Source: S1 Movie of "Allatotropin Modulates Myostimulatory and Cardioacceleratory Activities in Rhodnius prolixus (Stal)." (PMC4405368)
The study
The authors test whether the neuropeptide allatotropin, alone or with serotonin, affects contractions of the aorta (part of the dorsal vessel, which pumps haemolymph) and peristaltic waves of the anterior midgut (crop) in living R. prolixus, and whether it has a role in urine release after a meal.

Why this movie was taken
It illustrates the in vivo assay. The wings are removed to expose the dorsal cuticle of the abdomen, which is transparent, so the aorta and the anterior midgut can be watched under a dissection microscope. In the assays, abdominal segments IV and V were observed and movements were counted by eye over 3 min. Single colour view, with no fluorescent marker described and no labels. The assays used adult males, but the stage, sex, feeding state and any treatment of the insect filmed are not stated. Body orientation, frame interval and scale are not given; many frames are repeats.

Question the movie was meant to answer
What movements of the aorta and the crop can be seen through the dorsal cuticle, and how does each travel along the abdomen?

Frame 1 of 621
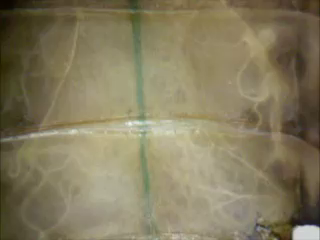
The kissing bug's circulatory and digestive pumps lie one above the other here, visible through the transparent dorsal cuticle. The aorta runs along the midline as a narrow pigmented tube, crossing the fold between two abdominal segments. Its contrast is natural, probably from biliverdin, which other work finds in *Rhodnius* pericardial cells beside the vessel. In this insect, the heart at the rear of the abdomen drives haemolymph forward through the aorta, whose muscular wall contracts in travelling waves. Beneath it, the broad pale mass is probably the crop, which stores blood and moves its contents by peristalsis while its epithelium passes water and salts to the haemolymph for excretion. The pale branching threads are most likely tracheae; those attached to the crop wall should move with it, giving natural markers of its contractions.

The assay asks whether allatotropin, alone or with serotonin, speeds these two muscles. Coupling them would make sense after a meal, when gut mixing and haemolymph flow both help deliver fluid to the Malpighian tubules.

At this instant the aorta is continuous and fairly even in width, with no obvious constriction, and the crop shows no clear contraction ring. One frame cannot tell rest from a phase between waves, nor reveal direction.

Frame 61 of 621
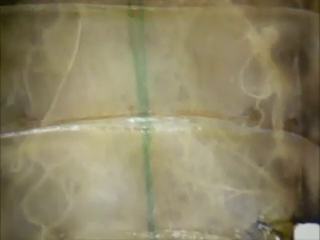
The aorta is beating: its wall opens and closes in a wave running from the segment with the long, unbranched trachea, across the fold, into the neighbouring segment. In the first segment the tube widens until its two walls separate around a paler lumen, while the second fills later. The first then narrows while its neighbour is still open, and soon both are narrow. By now the first is wide again with its neighbour still narrow, so a new cycle has begun in the same order. The even, thin aorta of frame 1 was therefore probably in its contracted phase.

Circular muscle shortening probably squeezes haemolymph onward, with elastic recoil or alary muscles reopening the vessel. If flow is forward, the wave is heading toward the head, but body orientation is unconfirmed.

The crop behaves differently and far more slowly. Toward the end of this interval, tissue at the base of the second segment's tracheal loop, against the border farthest from the fold, darkens and begins to spread along the loop. This could be the crop wall contracting or bulging there, but it has moved too little to give a direction.

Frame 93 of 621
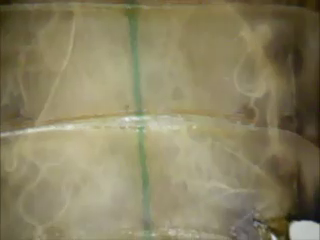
The aorta completes the beat begun earlier, and its contraction front can now be followed along the tube. The second segment opens first, its walls parting around a pale lumen while the first is still wide. Only then does the first segment narrow, starting at its end away from the fold and closing toward it. The second segment stays open until that closure nears the fold, then narrows quickly, leaving both narrow. Because the second segment opens before the first visibly squeezes, its filling is probably not just passive inflation by haemolymph pushed from next door; elastic recoil or alary muscles may help open it.

The crop is now sending a wave of its own, the opposite way. On the flank with the tracheal loop, the dark band climbs along the loop from the far border toward the fold, hiding the small dark patches beside it as it passes. On the other flank, a second dark area enters at the far border, below the forked transverse trachea, and also spreads toward the fold. Both probably belong to one oblique contraction of the crop wall that reaches the loop flank first. A bulge of darker contents pushed along by the muscle could look similar.

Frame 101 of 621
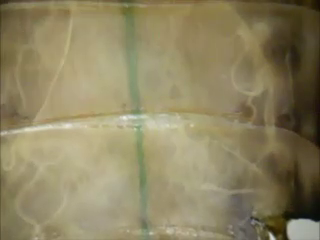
The aorta is starting another beat, and its relaxation begins in the same place as before. In the segment with the long, unbranched trachea, the tube widens and pales while staying narrow at the fold, and the vessel in the second segment remains thin and dark. Opening is therefore local and sequential, as the squeeze was. The paling probably comes from the pigmented wall spreading around a filling lumen. Elastic recoil or alary muscles could pull it open, though haemolymph arriving from farther upstream could also contribute.

Meanwhile the crop's dark band keeps advancing toward the fold. On the flank with the transverse trachea it moves up to that trachea within these few frames, and the branches of its fork draw together and fade as the band reaches them. Tracheae pulled together at the band itself fit circular crop muscle shortening there, rather than the whole gut sinking. The movement runs opposite to the aortic wave and is much slower: the band covers only a small part of the segment in the time an aortic front needs to cross most of one.

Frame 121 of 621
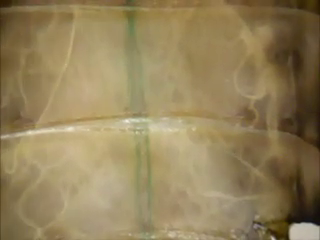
The aorta's relaxation now crosses the fold as a travelling wave, and a squeeze follows it along the same path. After the first segment opens fully, the second stays narrow briefly, then parts beside the fold while its far portion is still closed. The opening spreads quickly away from the fold until two separate walls flank a pale lumen. Only afterwards does the first segment begin narrowing and darkening at its far end, while its part near the fold remains wide. Relaxation and contraction therefore share one direction, leaving an open stretch ahead of the squeeze to receive haemolymph. This again argues against the first segment's own squeeze inflating the second, although pressure from farther upstream could contribute through the open tube.

The crop wave moves on through the second segment's flank. Its dark band leaves the transverse trachea and advances into the gap before the oblique one, while the tissue behind it pales and a fine branch there comes back into view, as expected if the wall relaxes once the contraction has passed. A narrow active zone with recovery behind it is how peristalsis works: each stretch of gut contracts in turn.

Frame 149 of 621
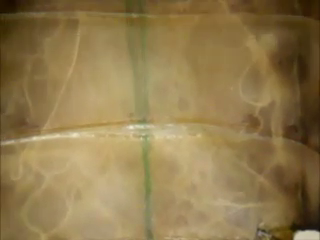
The aorta finishes its squeeze and starts refilling, completing a full cycle. As the first segment narrows, the contraction crosses the fold: the second segment's walls come together beside the fold while its far end stays open, then the closure runs away from the fold until the whole visible tube is thin and dark. This shared contracted phase lasts about 14 frames, a third of the cycle. The first segment then reopens from its end away from the fold, where two walls part, and the vessel just beyond that border is also wide. The second segment remains closed. The wave therefore probably enters from the neighbouring upstream segment rather than starting in this one. Beats recur roughly every 43 frames, but without a true frame interval this gives no rate.

On the flank with the transverse trachea, the crop's dark band passes the oblique trachea, which dims, and arrives at the fold. It has taken about 65 frames, one and a half heartbeats, to cross this segment, against only a few frames for an aortic front. Behind it the tissue is pale again and the transverse fork spreads open, so the contraction is local and moving, not a sustained tightening of the crop.

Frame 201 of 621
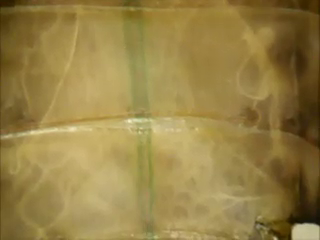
The aorta runs through one more complete beat and starts another, and its rhythm is holding steady. With the first segment still wide, the second parts. The first then squeezes to a thin dark line while the second stays open, and soon the second closes too. After this shared contracted phase, the first segment pales and reopens, widest at its end away from the fold, and the second follows, so both are now open. The second segment's successive openings are about 43 frames apart, supporting the earlier estimate. Such regularity, always in the same order, probably reflects a steady myogenic pacemaker upstream, perhaps tuned by neurohormones, rather than independent local twitches.

The crop wave appears to cross the fold and continue into the first segment. A fainter dark streak emerges there beside the aorta, near the fold, and moves toward that segment's far end, reaching about halfway. It keeps the direction and pace of the band in the second segment, so it is probably the same wave, though the change in camera tone makes it harder to follow. Behind it, rounded dark patches in the second segment stay sharp, probably tissue repositioned as the wave passed. This is propagated crop peristalsis, running opposite to the aortic wave.

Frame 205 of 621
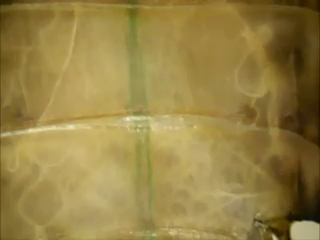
The aorta has begun the squeeze of its next beat, and the contraction front is caught partway along the first segment. The vessel there was broad and pale; its end away from the fold is now thin and dark, while the part nearer the fold remains wide and the second segment's two walls still flank an open lumen. This tapered shape fits circular muscle shortening in sequence, displacing haemolymph into the stretch already relaxed ahead of it. The front has covered about a third to half of the segment in only four frames, a small fraction of the roughly 43-frame cycle, so contraction spreads quickly.

The crop wave is too slow to follow over so few frames, but a faint dark patch is now forming beside the far end of the long trachea, farther along the path it has been taking. Tracheae on both flanks also sharpen together, which is mostly the camera's sudden change of tone and not gut movement.

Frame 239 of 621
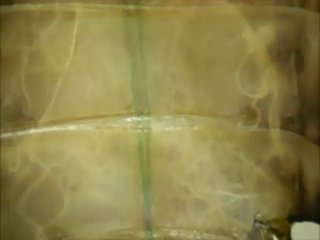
The aorta finishes its squeeze and refills, its two fronts travelling at about the same speed. The contraction closes the first segment while the second still holds an open lumen, then closes the second, crossing the visible tube in about 10 frames. The whole tube then stays thin for about 16 frames. The first segment pales from its end away from the fold and its walls part, and within another 10 frames the opening has crossed the fold, with the second segment's walls separated nearby but still closed at its far end. Similar front speeds suggest that relaxation, like contraction, is passed along the wall in sequence.

The crop wave leaves the visible abdomen. The dark patch beside the far end of the long trachea strengthens briefly, then clears as the wave probably passes beyond that border. From its start at the opposite border, it has needed about four heartbeats to cross both segments. Behind it, the rounded dark patches beside the aorta in the second segment stand out most strongly, and the tracheal network on the loop flank holds its shape, so the gut there is probably between contractions.

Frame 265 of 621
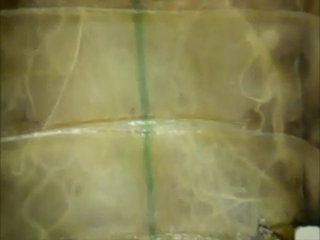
The aorta completes another filling and emptying cycle, and its contraction runs the full length of the visible tube. The second segment finishes opening as the relaxation reaches its far end, so both segments briefly share one open lumen. The squeeze then enters the first segment at its end away from the fold, leaving the vessel tapered. The first segment is narrow while the second is still open; the second then closes from the fold outward, and the whole tube stays thin and dark. The second does not clearly balloon as the first empties, so displaced haemolymph probably passes onward through the open lumen.

This tapered stage comes about 43 frames after the matching one at frame 205, supporting a stable upstream rhythm.

Crop movement is weaker than before: the tracheae mostly travel with the folds and cuticle. A side branch in the first segment's flank sharpens slightly, perhaps as tissue shifts in depth, but no peristaltic ring passes.

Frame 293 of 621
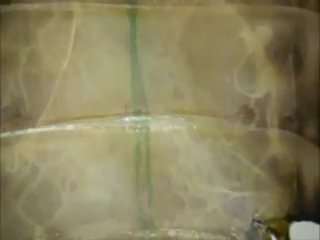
The aorta goes through another filling phase and starts its next squeeze, with a long relaxed stretch travelling ahead of the contraction. From the shared thin state, the first segment's walls part at its end away from the fold, and the opening runs to the fold while the second segment stays closed. The second then opens from the fold outward. Now the first is thin and dark at its far end but still wide near the fold, and the second's walls flank an open lumen. The open stretch thus spans more than one segment, so the moving contraction probably displaces a long column of haemolymph rather than a small local bolus. This tapered stage recurs about 88 frames, or two cycles, after frame 205, so the upstream rhythm remains steady.

The crop sends no new wave through these segments. The rounded dark patches left sharp in the second segment soften only slightly, while changing camera tone alters how tracheae stand out. The gut is probably resting between contractions as the heart beats on.

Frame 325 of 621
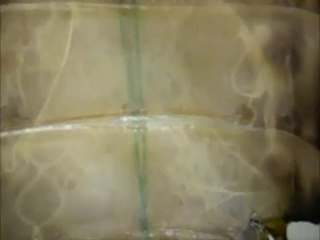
The aorta completes its squeeze and begins refilling in the same sequence. The first segment closes fully while the second still holds a lumen, and within about 11 frames both are thin and dark. They stay nearly closed for roughly another 15 frames before the first segment widens from its end away from the fold and its walls part. The second now opens beside the fold, tapering to a closed, dark far end. This matches the stage at frame 239, 86 frames or two cycles ago, so the pacing remains steady. The long shared pause, over a third of each cycle, probably gives haemolymph time to collect upstream before the next wave.

In the second segment, the rounded dark patches beside the aorta go on fading slowly, as they have since the crop wave passed, and the looped tracheae on the other flank keep their shape. A fade that lasts across several heartbeats is probably slow settling of the gut or overlying tissue, not a nudge from each beat. No new crop band travels through.

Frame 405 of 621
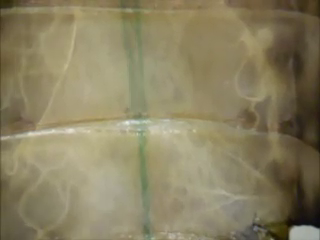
The aorta drives two more squeezes through both segments and begins refilling for a third, still on its upstream rhythm. Each time, the first segment closes while the second holds an open lumen, then both become thin and dark before the first reopens. Now the first is wide again and the second still closed, slightly earlier in the beat than at frame 325. The last tapered squeeze also came 85 frames after the one at frame 293, so the 43-frame cycle persists.

After a long quiet spell, the crop starts a second wave. Late in the interval, tissue at the base of the second segment's tracheal loop darkens against the far border, and the dark band climbs along the loop toward the fold. As it passes, the dark patch beside the loop disappears and the loop changes shape, probably because the contracting wall drags its tracheae. The first wave reached this same place about 330 frames ago, nearly eight heartbeats, and began on the same flank. The crop therefore has its own slow rhythm, with a contraction entering repeatedly from beyond the same border.

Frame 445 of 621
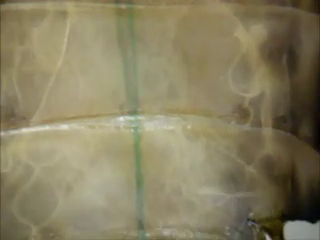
The crop's second wave now spreads through the other flank of the second segment, during a single aortic beat. A dark band enters at the far border, below the transverse trachea, reaches that trachea, and passes into the gap before the oblique one. The trachea's spread fork flattens as its branches draw together, so the crop wall is probably shortening and folding there, though a bulge of darker contents driven by the muscle could add to the darkening. The loop flank was again ahead, and the dark patch beside the loop now returns as the wall there relaxes. Path, order and pace repeat the wave of about 330 frames earlier, as expected for recurring peristalsis and not chance tissue sliding.

The aorta meanwhile keeps its order in the opposite direction: the second segment opens, the first squeezes, the second closes from the fold outward, and the first reopens. It is back near its frame 405 phase after about 40 frames, whereas the crop wave has not yet crossed one segment. The two muscles therefore run on separate rhythms and at very different speeds.

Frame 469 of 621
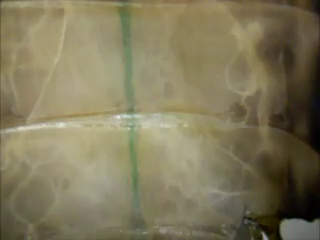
The aorta opens and empties the second segment in one sweep, and the squeeze is now caught crossing it. That segment is still closed while the first is wide, then its walls part along nearly its whole length within about four frames. The first then narrows from its end away from the fold, and now the second is closed beside the fold while its far end stays wide.

The crop's contraction moves on instead of simply reversing. The dark band leaves the gap between the two tracheae, passes the oblique trachea and nears the fold, while behind it the transverse trachea's fork spreads again and the tissue pales, as expected when the wall relaxes in the wake of a peristaltic wave. On the opposite flank, where the wave passed earlier, the dark patch beside the loop sharpens into two. During this one aortic beat the crop band advances less than half a segment. It is still within the second segment, heading opposite to the aortic squeeze.

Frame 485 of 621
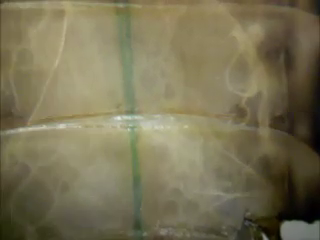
The aorta finishes its squeeze and begins the next filling. The far end of the second segment, still wide before, closes within about three frames, leaving the visible tube narrow. After a pause the first segment pales and widens from its end away from the fold, and its walls now part there while the second stays thin and dark. Relaxation therefore enters from upstream again, close to the phase seen two cycles ago at frame 405.

The crop band arrives at the fold and fades from the second segment's flank. In its wake, the rounded dark patches beside the aorta near the far border become sharper than at any time before, and the transverse fork stays open. These patches also stood out most strongly just after the first wave, so the passing contraction probably shifts the gut wall or overlying fat body and leaves it displaced. The broad darkening around the tracheal loop comes largely with uneven shading at the edge of the view and is not evidence of another contraction.

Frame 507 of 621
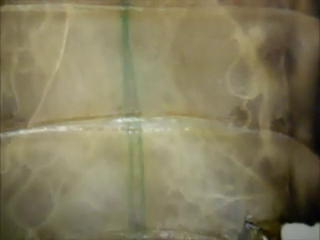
The aorta fills both segments and begins its next squeeze, arriving on schedule. The first segment's opening spreads to the fold while the second stays thin and dark. The second then parts beside the fold, its far end still closed, and opens fully within about eight frames. Almost at once, the first segment starts narrowing at its end away from the fold, and it is now tapered while the second's two walls flank an open lumen. This tapered stage comes 302 frames after frame 205, or seven cycles of about 43 frames, so the upstream pacemaker is probably very stable, though the true rate is unknown.

The crop's second wave crosses into the first segment, as the first wave did. A faint dark streak emerges beside the aorta near the fold, on the side of the transverse trachea, and moves toward the segment's far end, while small dark spots near the vessel disappear as it passes. It meets the aortic squeeze coming the other way without either being visibly delayed, which suggests separate muscles under separate control. In the second segment the rounded patches soften slightly, and no further band enters.

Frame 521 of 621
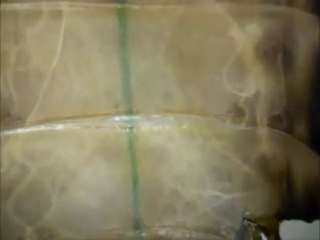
The aorta completes its squeeze and settles into the contracted pause between beats. The front sweeps the rest of the first segment, then crosses the fold: the second segment's walls meet beside the fold while its far portion still holds an open lumen, and about four frames later almost the whole visible tube is thin and dark. The tube then stays narrow to the end of this interval, with no clear reopening. Because the first segment stays shut while the second empties, the contracted stretch behind the front probably resists backflow, so haemolymph is pushed onward even though no valve is visible.

The crop wave continues while the aorta rests. Its faint streak beside the aorta moves beyond the middle of the first segment toward the far end, and a small dark patch appears on the other side of the vessel, toward the long trachea. The second segment, already behind the wave, changes little: its transverse fork and tracheal loop keep their shape. The crop band is faint here, perhaps because more tissue lies over the gut.

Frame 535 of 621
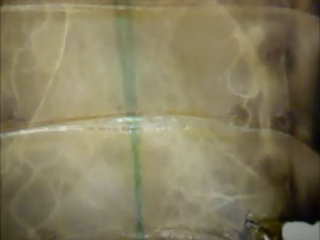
The aorta leaves its contracted pause and starts another filling, again from the upstream end. The whole visible tube stays thin and dark for several frames. The first segment then widens at its end away from the fold, and the opening lengthens toward the fold until the segment is broad and pale, with the vessel still tapering there and the second segment closed. Because the second segment stays narrow while its neighbour fills, it is probably still in its own contracted or refractory phase, which would keep the wave moving one way. This stage comes 130 frames after its match at frame 405, or three cycles of about 43, so the rhythm is unchanged.

The crop wave nears the end of its visible path. In the first segment, the small dark patch between the aorta and the long trachea moves toward that segment's far end, as a similar patch did late in the first wave. The aorta's opening runs the other way through the same segment. In the second segment, the tracheal loop becomes rounder and sharper, probably as tissue settles behind the wave.

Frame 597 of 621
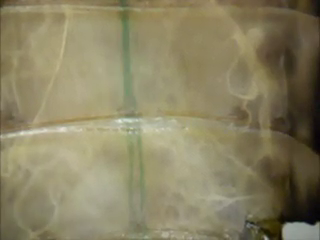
The aorta completes one beat and most of a second, each as relaxation followed by a squeeze along the same path. The second segment opens from the fold while the first is still wide. The first then narrows to a dark line, and both are thin before the first refills. The sequence repeats about 42 frames later, so the upstream rhythm holds. Now the squeeze has taken most of the first segment, leaving it wider only near the fold, while the second's walls flank an open lumen to its far end, probably receiving the haemolymph being displaced.

The crop's second wave leaves the visible abdomen early in this interval. The dark patch reaches the far end of the long trachea, lingers briefly and clears, just where the first wave ended about 330 frames before. The gut then rests. In the second segment, the dark area inside the tracheal loop slowly pales and its edge fork sharpens, as tissue probably settles between contractions. No new band enters from the far border.

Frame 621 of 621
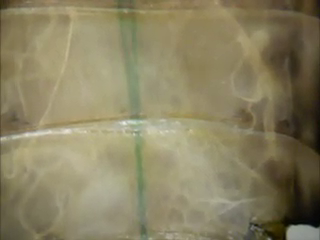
The aorta finishes its last visible squeeze and begins refilling, ending the movie in the same order it has kept throughout. As the first segment finishes closing, the second narrows beside the fold while its far portion still holds a lumen, and within about eight frames the whole visible tube is thin. The first segment then pales and widens from its end away from the fold. Its walls now part there, as does the vessel just beyond that border, while the second segment remains closed. This again places the wave's origin upstream of both segments. The stage matches frame 535, 86 frames or two cycles ago, so the probable myogenic rhythm remains steady.

The crop stays between waves: the tracheae on both flanks largely keep their shape and move with the folds and cuticle. That fits a crop rhythm several times slower than the heart's. The movie therefore shows repeated one-way aortic waves and two crop waves travelling the opposite way. If the aorta pumps headward, the crop waves run toward the tail, the direction that would carry contents toward the posterior midgut, but without a confirmed body orientation both remain inferences.

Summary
The dorsal vessel of *Rhodnius* pumps haemolymph by waves of muscle contraction, while the crop beneath stores and mixes the meal. In this movie the aorta beats steadily, about once every 43 frames; without a known frame interval this gives no rate. Each beat starts beyond the first visible segment. That segment widens (frames 149, 485, 621), then the second opens. The squeeze follows along the same path, leaving the first segment tapered while the second's walls still flank an open lumen (frames 205, 293, 507). The second closes from the fold outward, and the whole tube stays narrow for about 16 frames, over a third of the cycle (frame 521). The order never reverses. Circular muscle probably drives the squeeze, and elastic recoil or alary muscles the reopening. The crop sends two slow waves the other way. A dark band enters at the second segment's far border, loop flank first, draws tracheae together as it passes, crosses toward the fold, and continues more faintly through the first segment (about frames 50–225 and 385–560).

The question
The movie answers the question for both organs. In the aorta, alternating widening and narrowing travels from the segment with the long trachea, across the fold, into the next; frames 121–149, 205 and 293 show the fronts. Each front crosses the visible tube in about 10 frames. In the crop, a band travels from the second segment into the first, roughly eight times more slowly, and recurs after about 330 frames. The band is clear in the second segment (frames 79–149 and 409–485) and faint in the first (frames 157–213 and 490–550). If aortic flow is headward, the crop waves run tailward, as peristalsis toward the posterior midgut would; body orientation is unconfirmed. Whether the dark band is the constriction itself or darker contents bulging beside it cannot be settled here. The movie does not test allatotropin or serotonin.

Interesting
1. The second segment opens before the first visibly squeezes (frames 121, 469, 507). Relaxation may therefore be pulled by alary muscles or elastic recoil, not just inflated by local pressure. I am moderately sure, since pressure from farther upstream remains possible. Cutting alary muscles, or tracking injected beads alongside vessel diameter, would test this.

2. The pigment separates into two lines as the vessel opens (frames 149, 293), so it probably lies in the wall or attached pericardial cells rather than in the haemolymph. I am fairly sure of the location, but not of biliverdin as the pigment. Dissection, histology and pigment extraction would test both.

3. One crop wave comes for about every 7.7 heartbeats, so successive waves meet the aorta at different phases, and the second segment's gut tissue shows no movement at the heart's period. The two rhythms are probably independent. The ratio fits published *Rhodnius* values: about 41 beats per minute in control adult males (PMC3706402) and about 12 crop contractions per 2 minutes in control blood-fed females (PMC7947236) give about seven. I am fairly sure of the ratio here, but it rests on one crop interval. Longer recordings with a known frame rate, before and after allatotropin and serotonin, would show whether the two rhythms speed up together.

